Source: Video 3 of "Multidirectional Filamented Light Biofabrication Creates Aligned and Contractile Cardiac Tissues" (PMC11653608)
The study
The authors project filamented light into gelatin-methacrylate hydrogels densely loaded with cardiac cells. The light is meant to leave microfilaments and microchannels in the gel as guides for the cells. They compare projection geometries and test cell organisation and tissue movement.

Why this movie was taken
It is the extended recording of a tissue made with human iPSC-derived cardiomyocytes (45 million cells per mL, GelMA/Matrigel) in the 'directional' design; a companion movie shows a design with two layers projected at 90° to each other. No genetic modification or fluorescent marker is mentioned for this recording. It is a single greyscale panel with the tissue as a large pale body on a dark background; the small separate bright objects are not identified. Methods give 30 frames per second for contraction videos in general, but no clock or scale bar is visible, and about half the file's frames are duplicates. The tissue's age and whether it is electrically stimulated here are not stated.

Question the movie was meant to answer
Does the tissue move, and if so, when, where and in what direction?

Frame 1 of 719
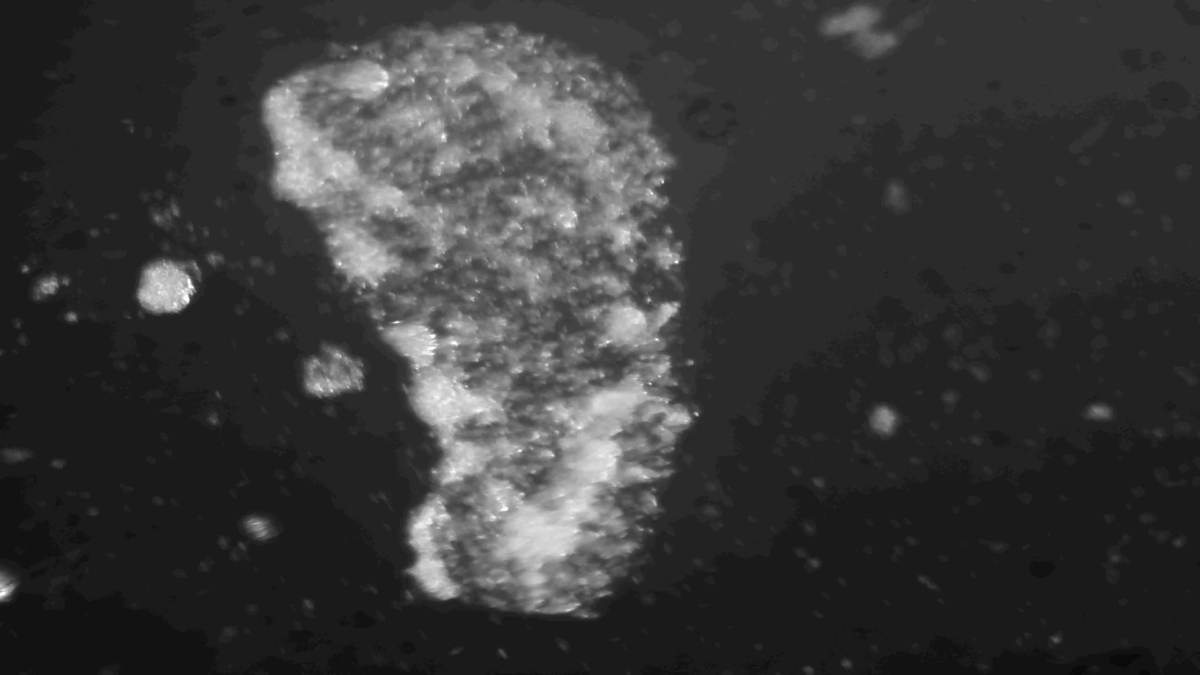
The tissue is a block of gelatin-methacrylate and Matrigel packed with human iPSC-derived cardiomyocytes, with no post or frame holding it in this view. In such cells generally, an action potential opens L-type calcium channels, the sarcoplasmic reticulum releases more calcium, and myosin pulls on actin until calcium is pumped away. Immature iPSC-cardiomyocytes often pace themselves, and gap junctions can carry the impulse from cell to cell. The whole body shortens together only if enough cells are coupled and pull on a shared, compliant matrix; the light-written filaments and channels are meant to line that pull up. The recording tests whether, where and along which direction this happens.

Here the tissue is one continuous body, broad at one end and tapering to the other. Its unlabelled contrast probably comes from light scattered by cells and gel: dense patches along the concave edge and in the narrow end suggest uneven packing of cells or matrix. Fine streaks run across the narrow half, perhaps reflecting the projected filaments, though motion or compression could smear texture similarly. The detached bright bodies may be cell clumps. A single frame cannot show whether the tissue is resting or contracting, so this outline serves as reference, not as a relaxed state.

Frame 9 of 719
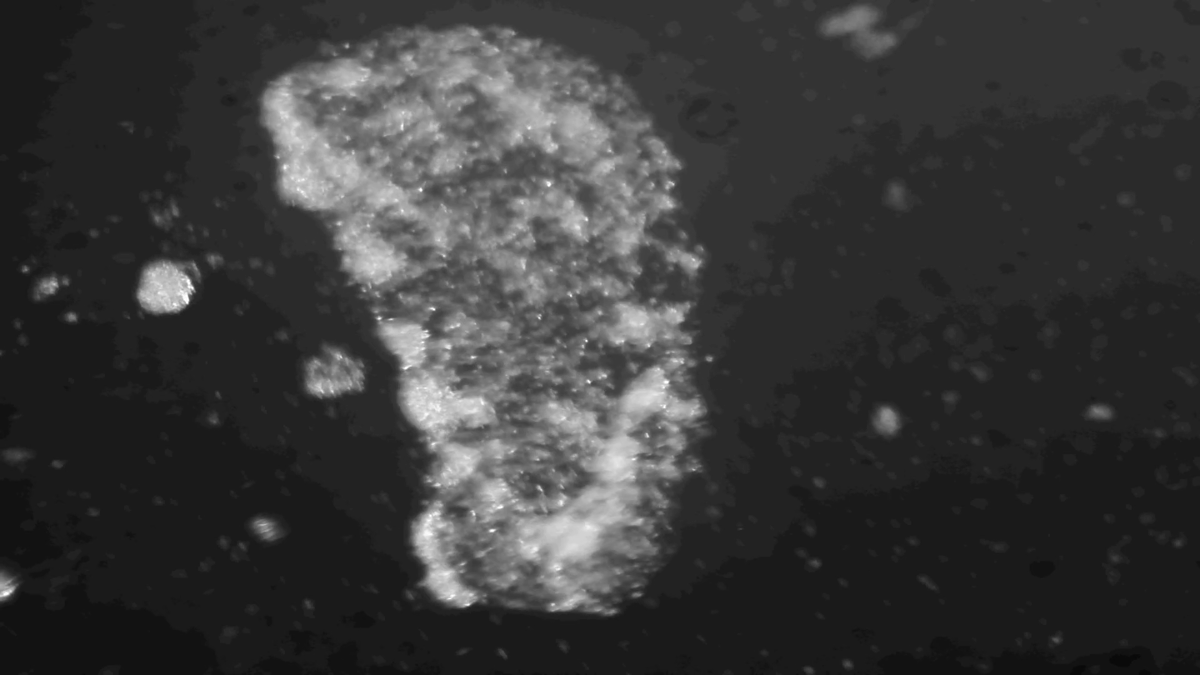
The narrow half is probably relaxing: the waist widens by nearly a tenth while the body's length barely changes. A strong lengthwise contraction could also bulge the sides, but it should shorten the body more than this. The first outline was therefore probably partly contracted, with the pull mainly across the body, roughly along the fine streaks.

The concave edge at the waist moves outward and the narrow tip swings away from the concave side, back toward rest. The broad half is at a different phase. Its concave shoulder is first pulled further inward, within about two frames, and is still held in at the end of the interval, while the opposite edge has already let most of its inward pull go. The two halves thus do not contract and relax together; cells around the shoulder probably activate later, or force reaches them late through the gel. As calcium is pumped back into stores, cross-bridges would let go and the stretched gel would recoil.

The larger detached bodies stay put, ruling out stage motion. Two smaller ones shift slightly, probably carried by displaced fluid. One widening cannot establish a rhythm.

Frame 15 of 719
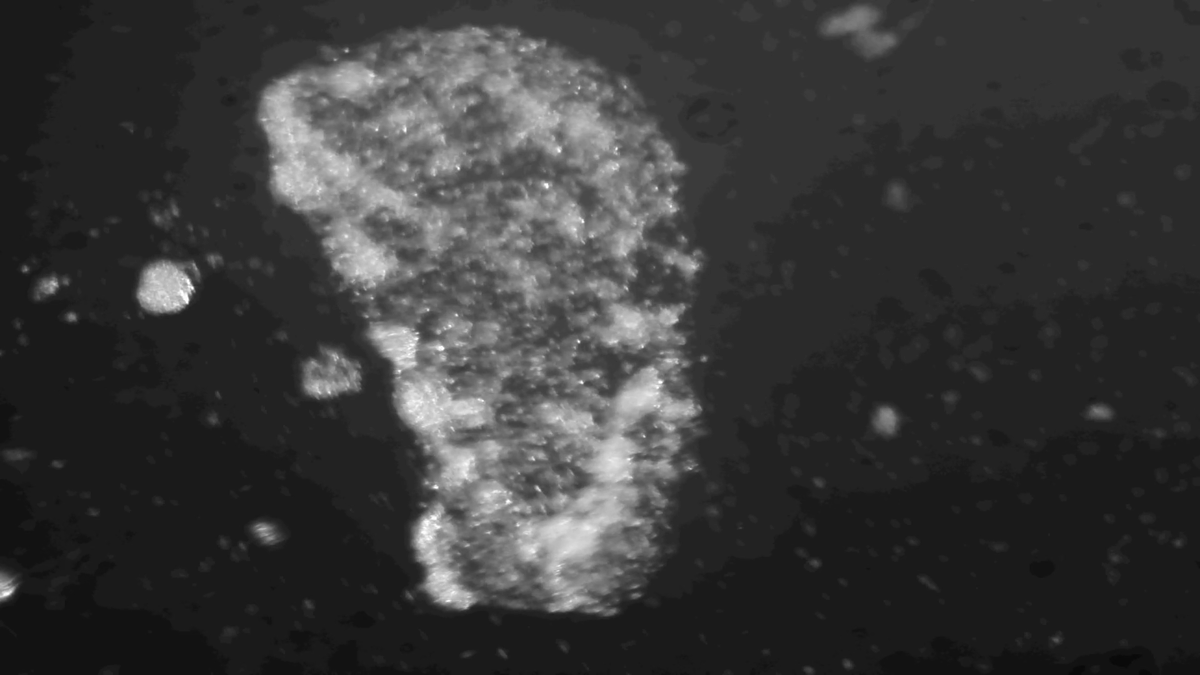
The tissue is probably finishing its relaxation, with the recoil now centred on the concave side of the broad half. That shoulder moves outward more than anywhere else, while the opposite edge and the narrow tip stay nearly still, so the body is stretching across its width again without lengthening. The shoulder covers most of its distance early and then slows. The waist just below follows slightly later and less far. This slowing fits cross-bridges detaching as calcium falls, with the stretched gel settling toward its resting shape, although duplicate frames blur the exact timing.

The broad half is therefore the last to let go, as it was the last to be pulled in. The small lag of the waist behind the shoulder could mean that it relaxes later, or that it is passively drawn along. A dense band in the narrow half, which had swung slightly past its resting place, shifts back toward the concave side, probably also elastic recoil. The nearest detached body drifts outward with the edge, consistent with fluid or gel coupling.

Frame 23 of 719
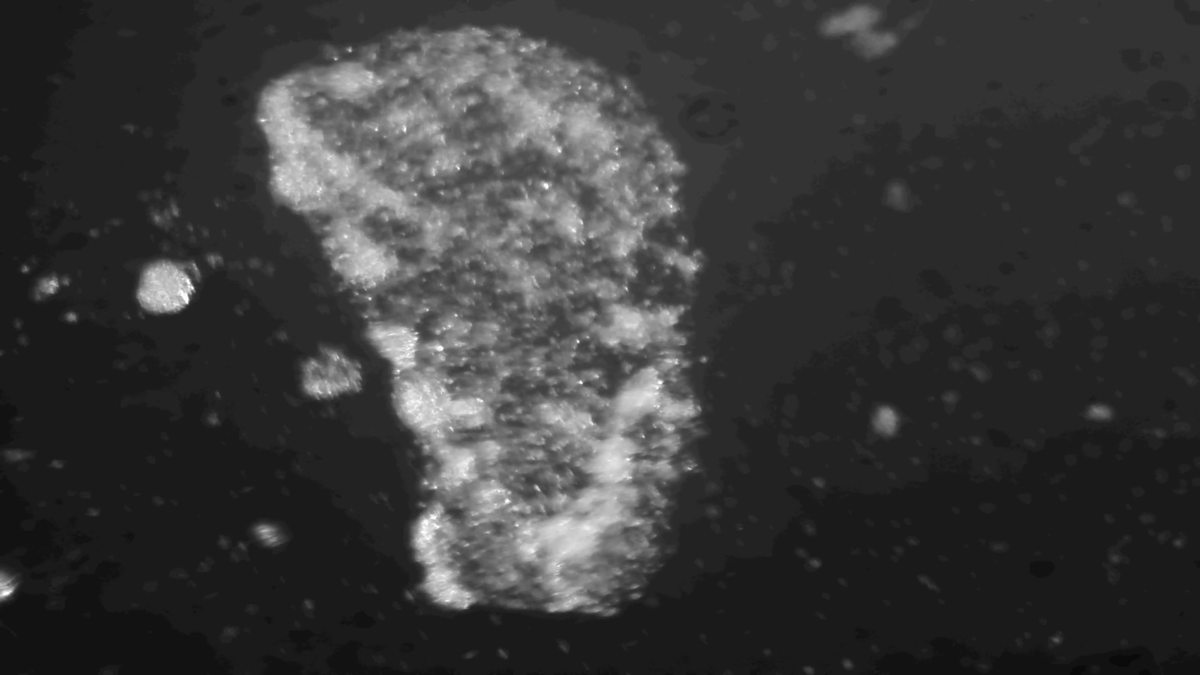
The tissue is now probably at mechanical rest between contractions: its shoulder, waist and narrow tip hold the positions reached at the end of the last recoil, with no shift beyond frame-to-frame flicker. The lack of creep suggests that most of the elastic recoil is complete. A sustained contraction could also hold a steady shape, but the widening that led here makes rest more likely. In cardiomyocytes generally, such a pause means that cytosolic calcium is low and few cross-bridges are attached. The recording shows neither calcium nor voltage, so the cells could be electrically quiet or already drifting toward their next action potential.

This outline is therefore a better relaxed reference than the first frame. The fine streaks across the narrow half persist in the still tissue, so motion blur is now a weaker explanation for them. However, a detached body beside the waist shows similar striping, so the streaks may be optical or compression texture and cannot be taken as light-written filaments.

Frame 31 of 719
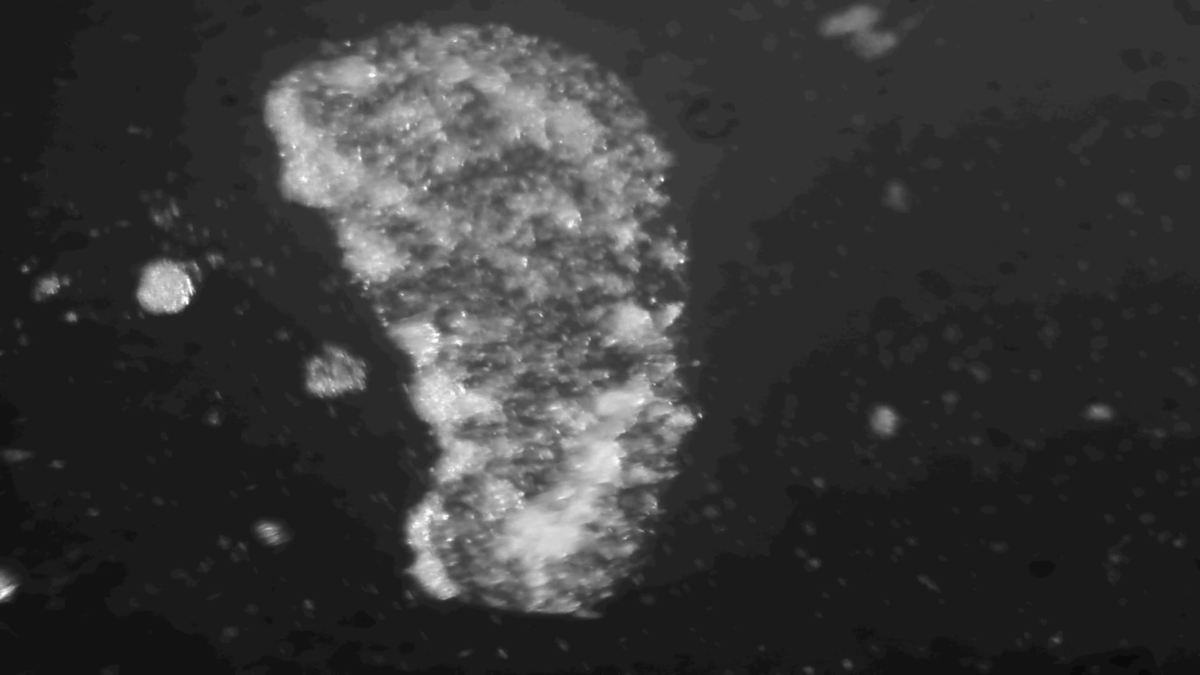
The tissue is now contracting again: its waist narrows by a little under a tenth with little change in overall length, undoing most of the earlier widening. This supports frame 23 as the rest between two contractions, although one return does not establish a steady rhythm or show what triggered it.

The opposite edge of the broad half, the dense patch at its outer corner and the concave waist pull inward first. The narrow tip and its dense band follow within about two frames, swinging toward the concave side. The shoulder, between the corner and the waist, comes last and is still moving inward as the interval ends, when the corner patch has already sprung back. Contraction therefore does not simply start at the narrow end and spread to the broad end; it begins at several margins almost together. A coupled wave of excitation from the opposite edge could give this order, but slow transmission of force through the gel could contribute.

As calcium rises, myosin probably pulls mainly across the body. The tip's swing suggests uneven pull, or a fixed point elsewhere. The detached body beside the waist follows inward, again suggesting coupling through fluid or gel.

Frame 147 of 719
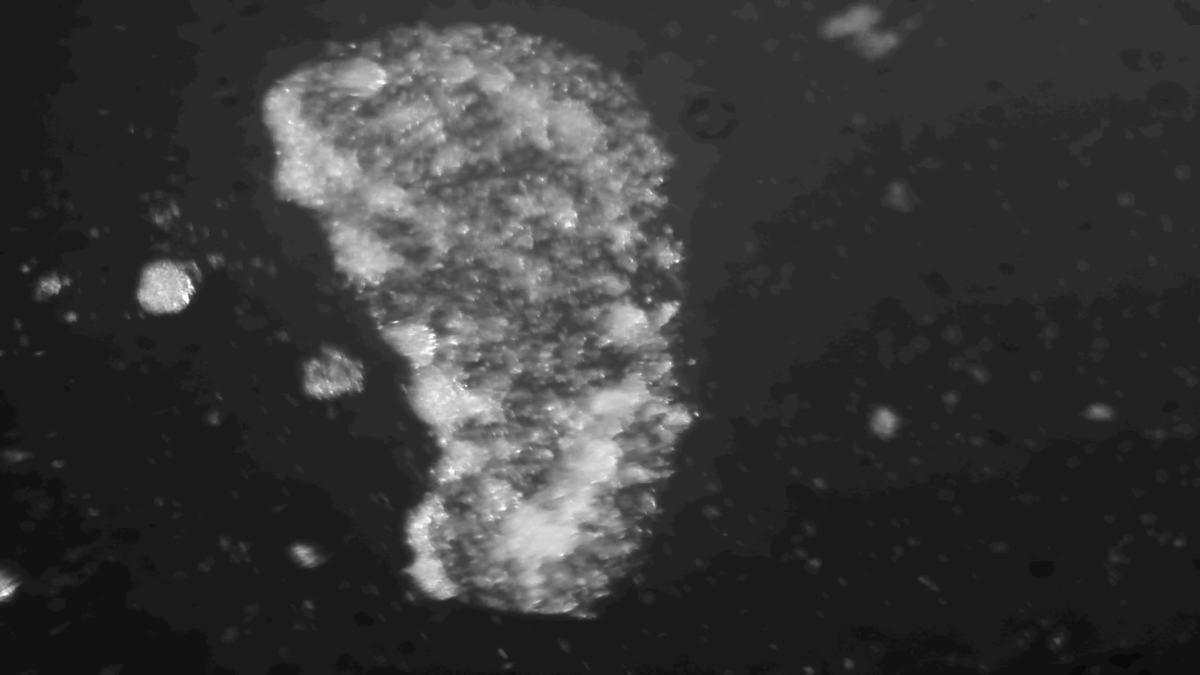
The tissue is beating repeatedly. The same cross-body contraction recurs about every 29 frames, and the position at frame 31 returns closely in the current frame, so this interval spans about four beats with no clear loss of amplitude: the body's outline shrinks by about 5% in area each time. If playback is real time at 30 frames per second, that is roughly one beat per second, which could reflect spontaneous pacing or external stimulation. Visible movement fills a little over half of each cycle; then the tissue holds still, probably with cytosolic calcium low, which supports the resting outline chosen earlier.

The order is only partly repeated. The shoulder always comes last, and the band returns while the upper waist is still pulled inward. However, the opposite edge of the broad half leads the narrow tip by one to two frames in the earlier beats, then loses that lead and is slightly behind in the latest. The shift is small, but the outer corner patch makes it too. It suggests that the activation route, or the site that fires first, is not fixed.

A small detached body near the narrow end moves closer to the tissue with every beat and also between beats, so drift or a steady flow probably carries it as well as beat-driven motion.

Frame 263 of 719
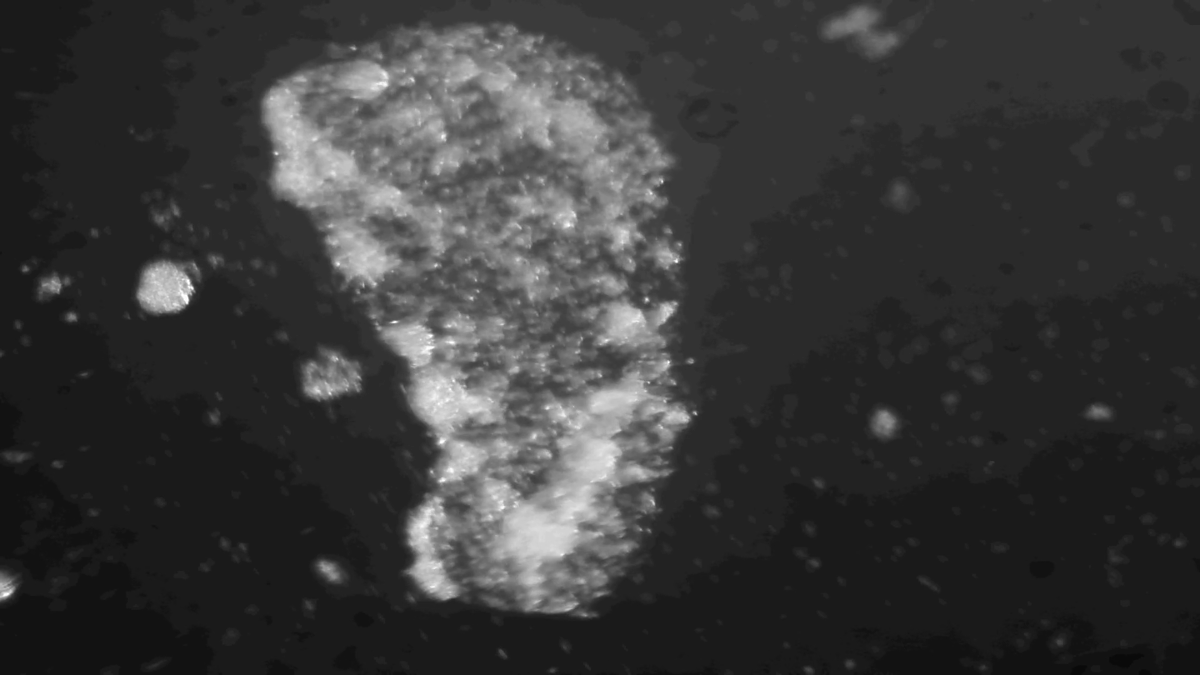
The tissue keeps beating with the same cross-body contraction, about four beats on from frame 147. The current frame again catches it shortening, with the waist and narrow-end band close to their earlier positions. The spacing remains near 28 to 30 frames, with no extra beat. This is consistent with a fairly stable pacemaker or an external stimulus, and with cells that clear and reload calcium fully enough between beats.

What has changed is the order. The narrow half now leads: its tip and waist pull in one to two and a half frames before the opposite edge and the outer corner of the broad half, which started first in the earliest beats. The shoulder still comes last. A purely mechanical delay through the same gel should stay constant, so excitation probably now reaches the broad half later, or begins nearer the narrow end. In mouse cardiomyocyte cultures the site of origin of spontaneous beats switches often (PMC9541716). As the halves fall out of step, the outline shrinks slightly less in some beats, although each half moves as far as before.

The small detached body keeps approaching the tissue, by a smaller step each beat and with a back-and-forth swing, which fits a slowing drift with beat-driven motion added.

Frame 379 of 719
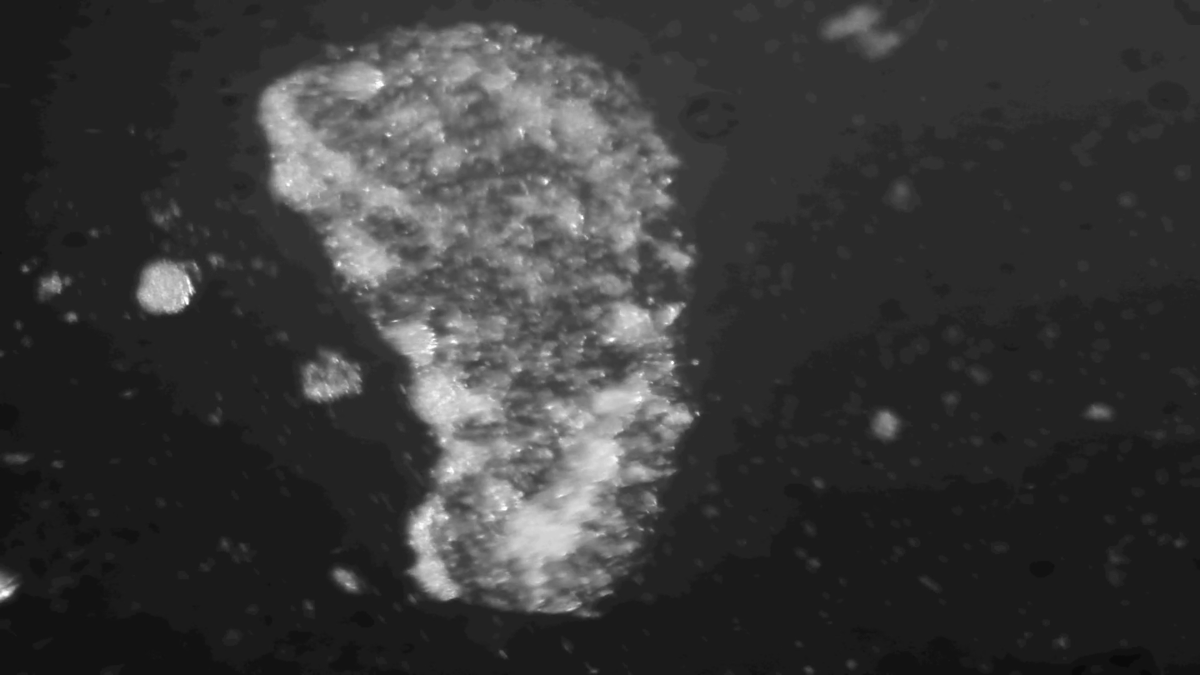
The tissue is still beating at about 28 to 30 frames per beat, some four beats on, with no skipped or extra beat. The current frame catches the beat early enough to expose the sequence: the narrow half has already shortened, its band swung and the waist drawn in, while the opposite edge of the broad half is less than halfway in, with a gap there still open, and the shoulder is near its resting position.

This lead varies. In one beat of this interval the opposite edge kept level with the narrow tip; in the others it came about one and a half to two and a half frames later. In this cycle's predecessor the shoulder was still pulled inward while the band was already returning. A delay that changes from beat to beat makes it more likely that cells in the broad half contract themselves, on their own activation, and are not simply towed through the gel. Variable conduction between the halves, or a shifting first-firing site, could cause it.

Shortening takes only a few frames and waist recoil at least three times longer, fitting rapid calcium release and slower reuptake.

The small detached body keeps creeping toward the tissue, by less with each beat.

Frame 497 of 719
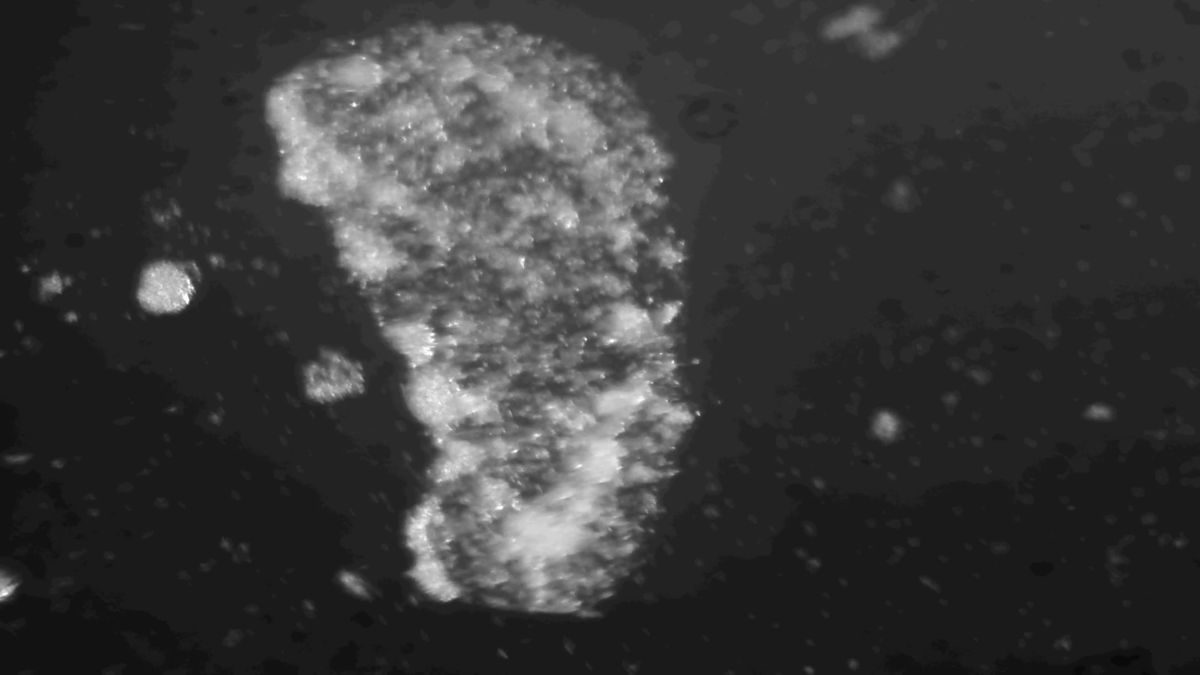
The tissue keeps its rhythm, with beats about 26 to 32 frames apart and roughly four beats on. The current frame falls later in the beat than frame 379. The broad half has now contracted, its shoulder drawn inward and the opposite edge pulled in so that the gap there has closed, while the concave waist is already easing outward.

The two halves therefore briefly move in opposite senses. Early in this interval they are furthest out of step: near frame 405 the narrow half contracts about four frames before the opposite edge, and the shoulder follows later still. By the current beat that delay has shrunk to little more than one frame. While the halves are out of step the outline shrinks by about 4.3% in area, against 5.3% in the first beats, although the tip and opposite edge each travel as far as before. Loss of synchrony, not weaker cells, therefore probably explains the smaller beat. Slow, changing conduction through patchily coupled cells could do this; elastic force passing between the halves could still contribute.

The band then returns and the tissue rests until the next beat. The small detached body lies only slightly nearer the tissue; its approach has slowed although beating has not.

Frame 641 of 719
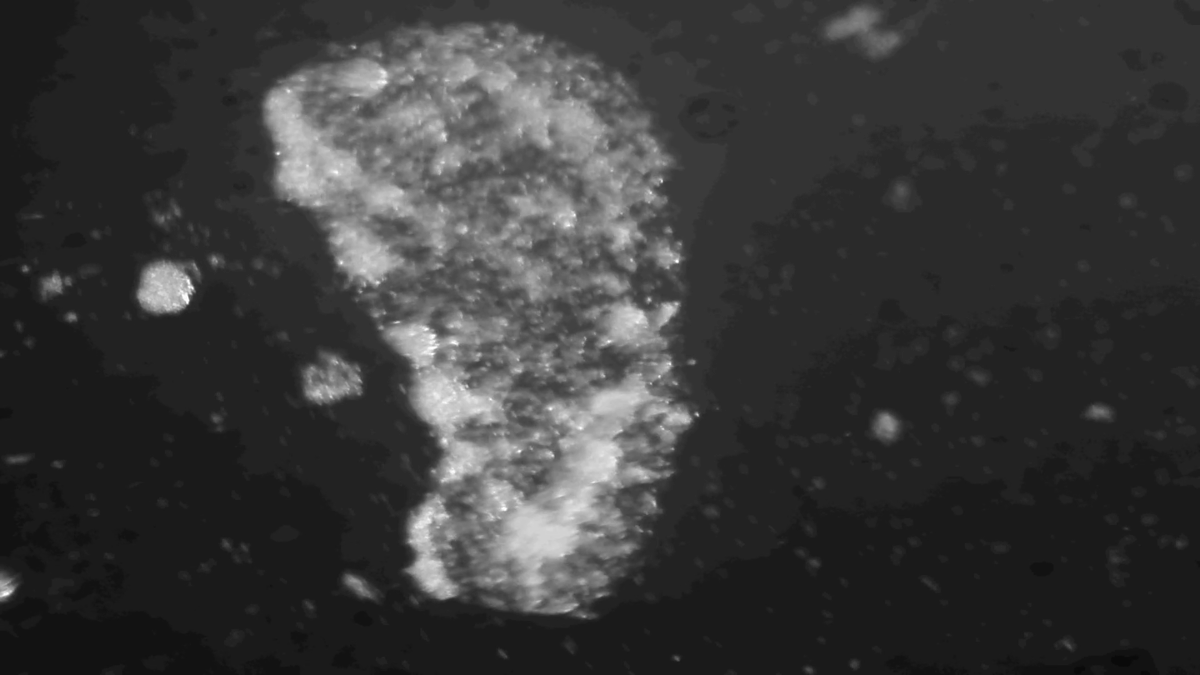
The tissue is still beating, about five beats on from frame 497, with little change in resting shape. Counting the contraction under way at the start, this makes 23 beats with none skipped or extra, arguing against marked fatigue. Spacing varies between about 26 and 31 frames, close to what the frame sampling can resolve, so it cannot separate a spontaneous pacemaker from external stimulation.

The two halves are back nearly in step. The opposite edge of the broad half now pulls in within about two frames of the narrow tip, and in the latest beat at the same time. The outline again shrinks by about 5%, as in the first beats, which supports synchrony as the reason for the smaller beats before. In the current frame the narrow half's band, the waist and the opposite edge are already in, while the shoulder has covered only about a third of its path. The shoulder has followed the opposite edge in every beat, so this part of the order is fixed. It probably reflects late activation there, though recoil of neighbouring tissue could help push it.

The small detached body creeps only slightly closer, while most of the others keep their places.

